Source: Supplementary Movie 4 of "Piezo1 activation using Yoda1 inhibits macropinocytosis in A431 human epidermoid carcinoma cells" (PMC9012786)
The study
The authors treat A431 cells, a human epidermoid carcinoma line with high levels of EGF receptor, with epidermal growth factor (EGF) and with drugs that act on calcium or potassium channels, and examine membrane ruffling and macropinocytosis (uptake of fluid in large vesicles). One drug is Yoda1, an agonist of the mechanosensitive calcium-permeable channel Piezo1.

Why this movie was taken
It is part of a comparison between Yoda1 and ionomycin, a calcium ionophore. The cells were pretreated for 5 min with TRAM-34 (10 µM), an inhibitor of the calcium-activated potassium channel KCa3.1, then given EGF (20 nM) and ionomycin (5 µM). Imaging started immediately after EGF and ionomycin were added. Single-panel differential interference contrast (DIC) movie, no fluorescent marker; one frame every 10 s for 10 min, clock in min:s. Scale bar 20 µm.

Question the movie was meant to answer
In cells pretreated with TRAM-34, what happens at the cell periphery after EGF and ionomycin are added, and are peripheral membrane ruffles seen or not?

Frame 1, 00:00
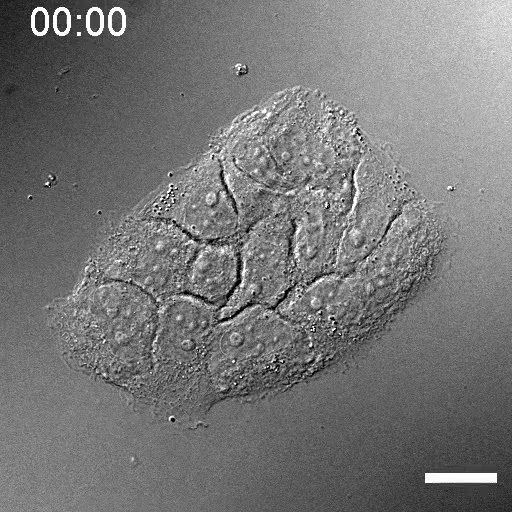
These A431 cells form a small epithelial island of about a dozen cells. Inner cells are hemmed in by neighbours, while outer cells have a free margin where actin can push the membrane outward. In these EGF receptor-rich cells, EGF normally activates Ras, PI3-kinase and Rac. Branched actin then lifts the margin into ruffles, some of which fold back and seal around fluid as macropinosomes. Ionomycin carries calcium into the cytosol, which would ordinarily open KCa3.1, letting potassium out and hyperpolarising the membrane. That voltage change could plausibly disturb charge-sensitive signalling proteins at the inner leaflet, such as Rac or K-Ras. Because TRAM-34 blocks KCa3.1, the experiment asks whether the margin can ruffle when calcium rises without that potassium efflux.

The drugs have only just arrived, and the cells look intact and well spread: they stay joined along sharp borders, and their nuclei show clear nucleoli. The outer cells thin into a granular margin with fine, hair-like projections, probably retraction fibres or filopodia, and no broad, folded ruffles stand out. Small vesicles or droplets already cluster in several cells, so they cannot be credited to EGF. DIC shows neither calcium nor voltage, and one frame cannot show whether the edge is moving.

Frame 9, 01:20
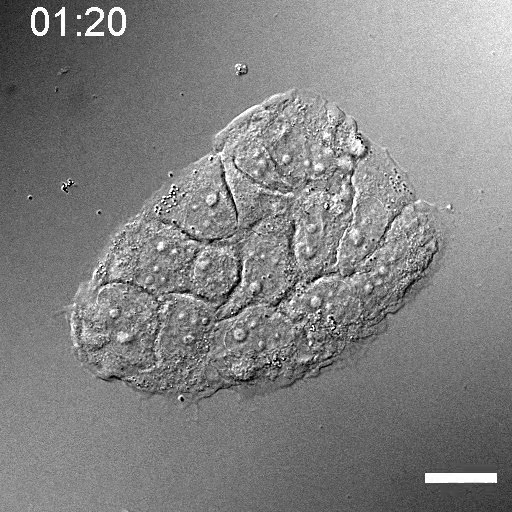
Within 80 s the outer cells draw in their thin skirts and push up smooth, clear swellings at their margins, so contraction and a weakened edge seem to dominate from the start. The island gives up about 6% of its footprint; the lower-left and lower margins retreat by roughly 5 to 9 µm, carrying an attached particle about 6 µm inward and leaving fine retraction fibres on the substrate. Calcium entering through ionomycin probably activates myosin II through calmodulin and myosin light-chain kinase. EGF alone is a less likely cause, because the companion island given only EGF spreads slightly over the same 80 s, although that is one island against one.

The top cell beads up small round knobs along its right flank by 00:20 to 00:30, and a lumpy swelling grows beside them, as expected if pressure lifts membrane off the cortex. Its other free edge gains a low, smooth, clear hem by about 00:40, and thin folds follow on the lower-left cell and the lower-right margin. A stalled, Rac-driven ruffle cannot be excluded. In the EGF-only companion, however, ruffles stand up as thin, wavy ribbons, whereas this hem stays flush with the margin, so a swollen edge fits at least as well and retraction alone could wrinkle the folds. Inner cells stay joined, and no new macropinosomes can be identified with confidence.

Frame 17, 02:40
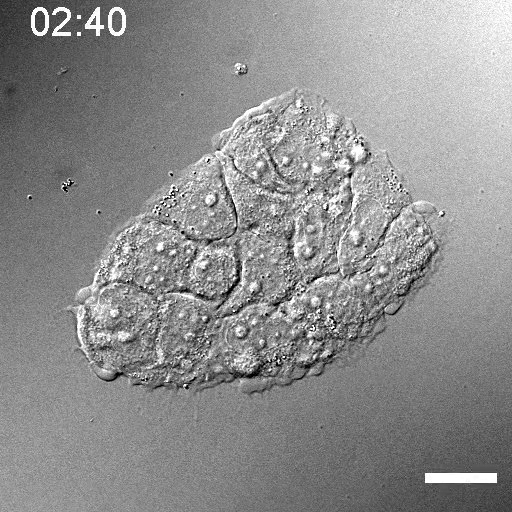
The outer cells keep contracting, but more slowly, and smooth, rounded lobes now push out from their margins. The lower margin draws in by nearly another 4 µm where its attached particle sits, leaving fine fibres behind. At the lower-left corner a lobe grows steadily from about 01:30. Others appear by about 02:00 at the nearby cell junction and the right-hand tip, while the lower edge becomes scalloped with overlapping flaps.

The lobes look clear and free of granules. That fits blebs, where myosin-driven pressure lifts membrane off a weakened cortex, perhaps helped by loss of cortical actin; in lymphoma cells ionomycin disrupts the actin cytoskeleton within 10 min (PMC3918691). The thin flaps and the top cell's hem, now more uneven, remain the only candidates for actin-driven ruffles, but they stay at the edge and do not stand up or sweep inward. Companion cells given TRAM-34, EGF and Yoda1 already show curved, wavy ribbons by this time, so the inhibitor itself does not abolish ruffling and the difference probably lies with ionomycin. DIC cannot show which protrusions contain branched actin. No lobe can be seen closing into a macropinosome, and the cells remain joined.

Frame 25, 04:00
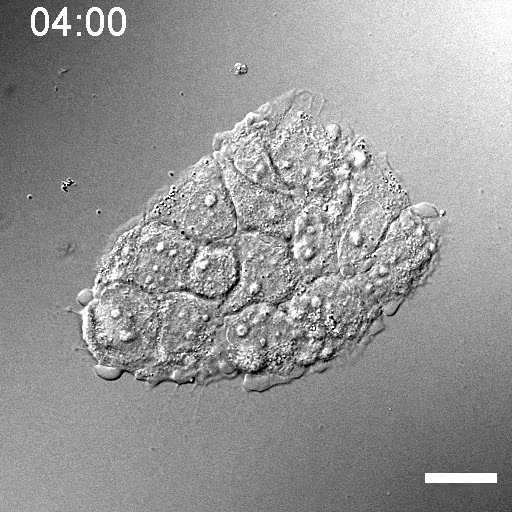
The outer cells keep contracting, and the top cell now joins in strongly, while the peripheral lobes persist rather than sweep inward as travelling ruffles would. The top cell's apex draws in about 3 µm, leaving looped strands at its former edge, and its once continuous hem retreats and breaks into a row of lumps. One of its early right-flank lobes rounds into a knob. The lower-left margin draws in by 1 to 2 µm and its neighbour's attached particle moves inward by a little over 2 µm, again leaving fibres on the substrate.

The lobes at the lower-left corner, nearby junction and right-hand tip stay smooth and clear, and the first two become rounder and more pinched at the base. Blebs in other cells often retract within a minute or two as actin and myosin rebuild beneath them. Sustained calcium may be slowing that repair here, which would strengthen the bleb reading: in a colon carcinoma line, calcium falls as the cortex re-forms in retracting blebs (PMC7817837). The broad, clear flap on the lower edge is less certain and could still be an actin-driven ruffle. No lobe visibly seals into a macropinosome, and the cells remain joined.

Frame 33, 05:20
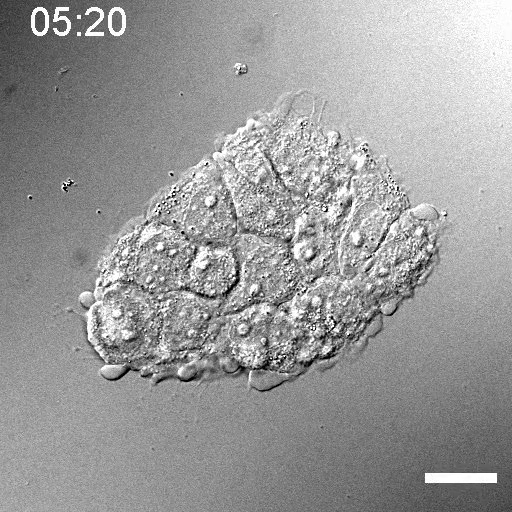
The outer cells are still contracting slowly, and their thin peripheral folds are giving way to rounded, clear lobes. The lower-left margin draws in another 1 to 2 µm and carries its corner lobe with it; that lobe is now more oval and pinched at its base. The top cell's apex withdraws about 2 µm more, mostly before 05:00, leaving looped strands, while the lumps along its former hem become less distinct.

Along the lower margin a small flap gradually swells into a smooth lobe, and angular flaps on the lower-right edge round up too. This suggests that some early folds are becoming blebs, probably as contraction raises pressure and sustained calcium weakens the cortex and its attachment to the membrane. Local swelling is another possibility. The broad lower flap narrows along the margin and its outline smooths, which leans toward a bleb without excluding a stalled ruffle.

The change is no longer only peripheral. The inner cells remain joined, but their cytoplasm has coarsened and the small central cell stands up from its neighbours behind a deeper edge, so contraction or swelling is probably thickening them as well. No lobe visibly closes into a macropinosome.

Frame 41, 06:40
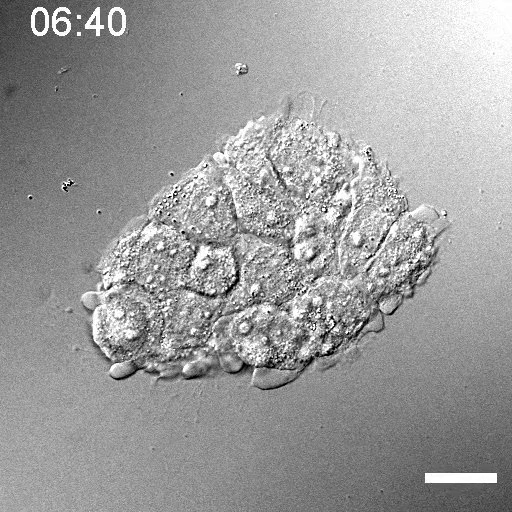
The lower-left cells are still being pulled inward by slow contraction, and most clear lobes persist or enlarge rather than cycle as ruffles. The lower-left margin retreats another 1 to 2 µm with its corner lobe. The top cell's apex has almost stopped, moving less than 0.5 µm, but its right-hand neighbour now draws in its droplet-bearing edge by about 1 µm. Along the lower margin, two lobes swell and become better defined, as does one on the lower-right edge, fitting blebs fed by cytoplasmic pressure where the cortex is weak.

The cell above the broad lower flap also shows a smooth, granule-poor bulge on its side facing a neighbour, clearest from about 06:00, and small rounded knobs sit in the groove between the top cell and its right-hand neighbour. This suggests that the response is reaching cell contacts, although a thin overlapping edge exposed as a cell rounds could look similar. The right-hand tip lobe becomes more angular and less domed, perhaps through partial collapse or tethering, so not every lobe simply inflates. No fresh travelling ruffles or closing macropinosomes are evident, and the island stays joined.

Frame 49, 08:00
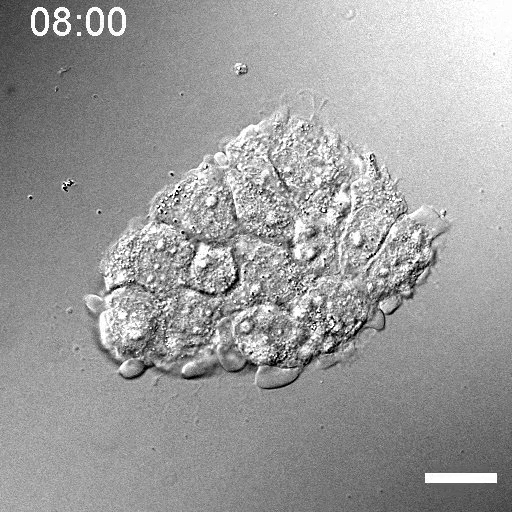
The outer cells are still contracting, most clearly at the lower left, where clear lobes are carried along with the margin. The lower-left cell's free margin retreats another 2 µm or so, and its corner lobe moves inward by nearly 3 µm while rounding up. The groove against its upper neighbour sharpens, which suggests that this cell is thickening and rounding while staying attached. The nearby junction lobe becomes narrower and more pointed, perhaps because it is tethered or partly emptied.

The broad lower flap shortens along the margin into a compact, smooth lobe; its outer edge holds its place while the cell body withdraws behind it, further favouring a bleb over a spreading ruffle. Beside it, the bulge facing a neighbour now looks continuous with an enlarging marginal lobe, so it may be an extension of the free edge rather than a separate response at the cell contact.

Not every swelling lasts. The top cell's right-flank knob flattens and its lumpy swelling fades, so this cell may be recovering some cortex there or redistributing its contents. Lobes that do last for minutes fit a cortex that is slow to rebuild under sustained calcium, though local swelling remains possible. No new travelling ruffles or sealing macropinosomes are evident.

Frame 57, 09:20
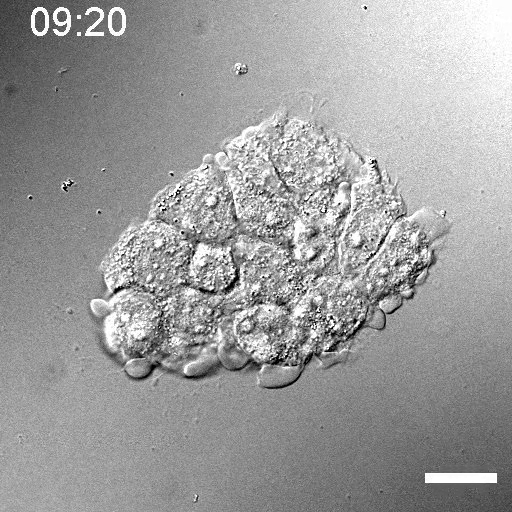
The outer cells are still contracting slowly, but only some lobes move with them. At the lower left the margin and corner lobe draw in by a little under 2 µm and the nearby junction lobe by about 2 µm, whereas the lobes along the lower and lower-right edges hold their places. The junction lobe loses its point and rounds up, which suggests that a tether released and makes emptying less likely.

Lobes on the lower-right edge become rounder, and a small knob stands out more clearly beside the existing one on the upper-left margin. In the groove between the top cell and its right-hand neighbour, a smooth dome about 3 µm wide rises clear of the surrounding granules, so blebbing is reaching a cell contact as well as the free edge, probably because actomyosin pressure still exceeds the hold of a calcium-weakened cortex. A thin, angular flap on the lower-right margin sharpens, so some sheet-like membrane persists, but it does not sweep inward as a travelling ruffle.

TRAM-34 has not brought wavy ruffles to this island, although companion cells given TRAM-34, EGF and Yoda1 did raise them. Without a matched cluster given ionomycin and no inhibitor, what blocking KCa3.1 changed here remains unknown. No macropinosome visibly seals.

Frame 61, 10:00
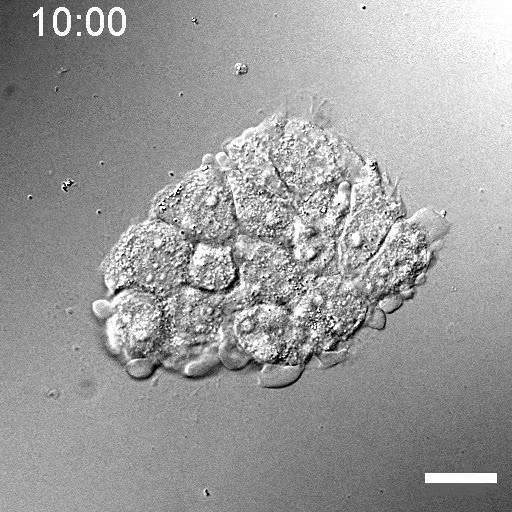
The outer cells have almost stopped contracting, and their long-lived lobes neither collapse nor ruffle inward by 10 min. The lower-left corner lobe and the nearby junction lobe each ride inward by well under 1 µm with their cell, keeping nearly the same shape. The top cell's looped strands stay fixed beyond its body. Its right-hand neighbour bares fine spikes along its free edge, as expected if adhesions hold while the cell body withdraws. The smooth dome in the groove between these two cells still stands out and is a little longer, so membrane remains poorly supported at this contact too. The angular flap on the lower-right margin changes little.

The periphery therefore stayed deformable with KCa3.1 inhibited, but it did not ruffle as EGF-treated A431 cells do. The early hem and folds are the only candidates for actin-driven ruffling, and they remained low and never stood up as ribbons or swept inward. The later lobes look more like blebs that a calcium-weakened cortex fails to retract. Telling the two apart would need an actin marker, and uptake would need a fluid tracer, since no macropinosome visibly sealed.

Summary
EGF normally drives Rac-dependent actin ruffling, while ionomycin raises calcium, which can activate myosin and weaken the cortex. Here TRAM-34 should block the KCa3.1 potassium efflux that calcium would otherwise trigger. At 00:00 the outer cells have thin, granular skirts and no broad ruffles. By 01:20 they are contracting strongly: the island has lost about 6% of its footprint, round knobs have beaded up on the top cell from about 00:20, and its other edge carries a low, smooth hem (by about 00:40). By 02:40 the lower margin has withdrawn most of its skirt, leaving fine fibres, and carries flaps and clear lobes. From 02:40 to 05:00 the top cell's apex withdraws about 5 µm and its hem breaks into lumps, while inner cells become coarser. Slow contraction continues to 10:00, when about 18% of the footprint is gone. Most clear lobes persist; those at the lower left ride inward with their cell, those on the lower edge hold their place, and a few on the top cell flatten. They probably are blebs driven by contractile pressure, although local swelling is possible. The island stays joined, and no macropinosome visibly seals.

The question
After EGF and ionomycin in TRAM-34-treated cells, the periphery contracts and throws out smooth, long-lived, bleb-like lobes; typical peripheral ruffles are not seen. The only candidates are the top cell's hem (from about 00:40) and thin folds and flaps on the lower margins (01:20 to 02:40). These stay low and at the edge, round up or break into lumps, and never sweep inward. In the companion movies, cells given EGF alone, or TRAM-34 with EGF and Yoda1, raise thin, wavy ribbons that fold and change over minutes, and neither island shows the rapid early shrinkage seen here. TRAM-34 therefore does not bring back that kind of ruffling when ionomycin is present. DIC cannot exclude branched actin in the early folds, each condition is one island, and no movie shows EGF and ionomycin without TRAM-34, so the effect of the inhibitor itself is not isolated. Macropinocytosis is not demonstrated.

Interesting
1. The lobes exclude granules and many last for minutes (lower margin, 05:20 to 10:00). Sustained calcium may prevent cortical actin and ezrin from rebuilding beneath them; in a colon carcinoma line, active ezrin limits calcium entry and promotes bleb retraction (PMC7817837). I am fairly sure of their persistence, less sure of the cause. Live imaging of actin, ezrin and a membrane marker, with calcium chelation or blebbistatin, would test it.

2. Some thin flaps appear to become rounded lobes, notably the broad lower flap and those on the lower-right edge. Stalled ruffles may lose their actin scaffold and fill with cytoplasm, or the flaps may have been flat blebs from the start. Confidence is moderate, because separate structures could overlap. Dual imaging of Arp2/3 and a cytoplasmic dye would follow one structure through the change.

3. Inner cells also respond: much of their coarsening comes within the first 5 min, the small central cell stands up from its neighbours, and a smooth dome rises in a groove between two cells by 08:00 to 10:00. Debris on the substrate stays equally sharp from about 02:00, so focus drift is an unlikely cause, and the companion islands do not coarsen this way. Thickening by contraction and swelling remain hard to separate, so confidence in the cause is low to moderate. Confocal height and volume measurements, with and without TRAM-34, would separate them.

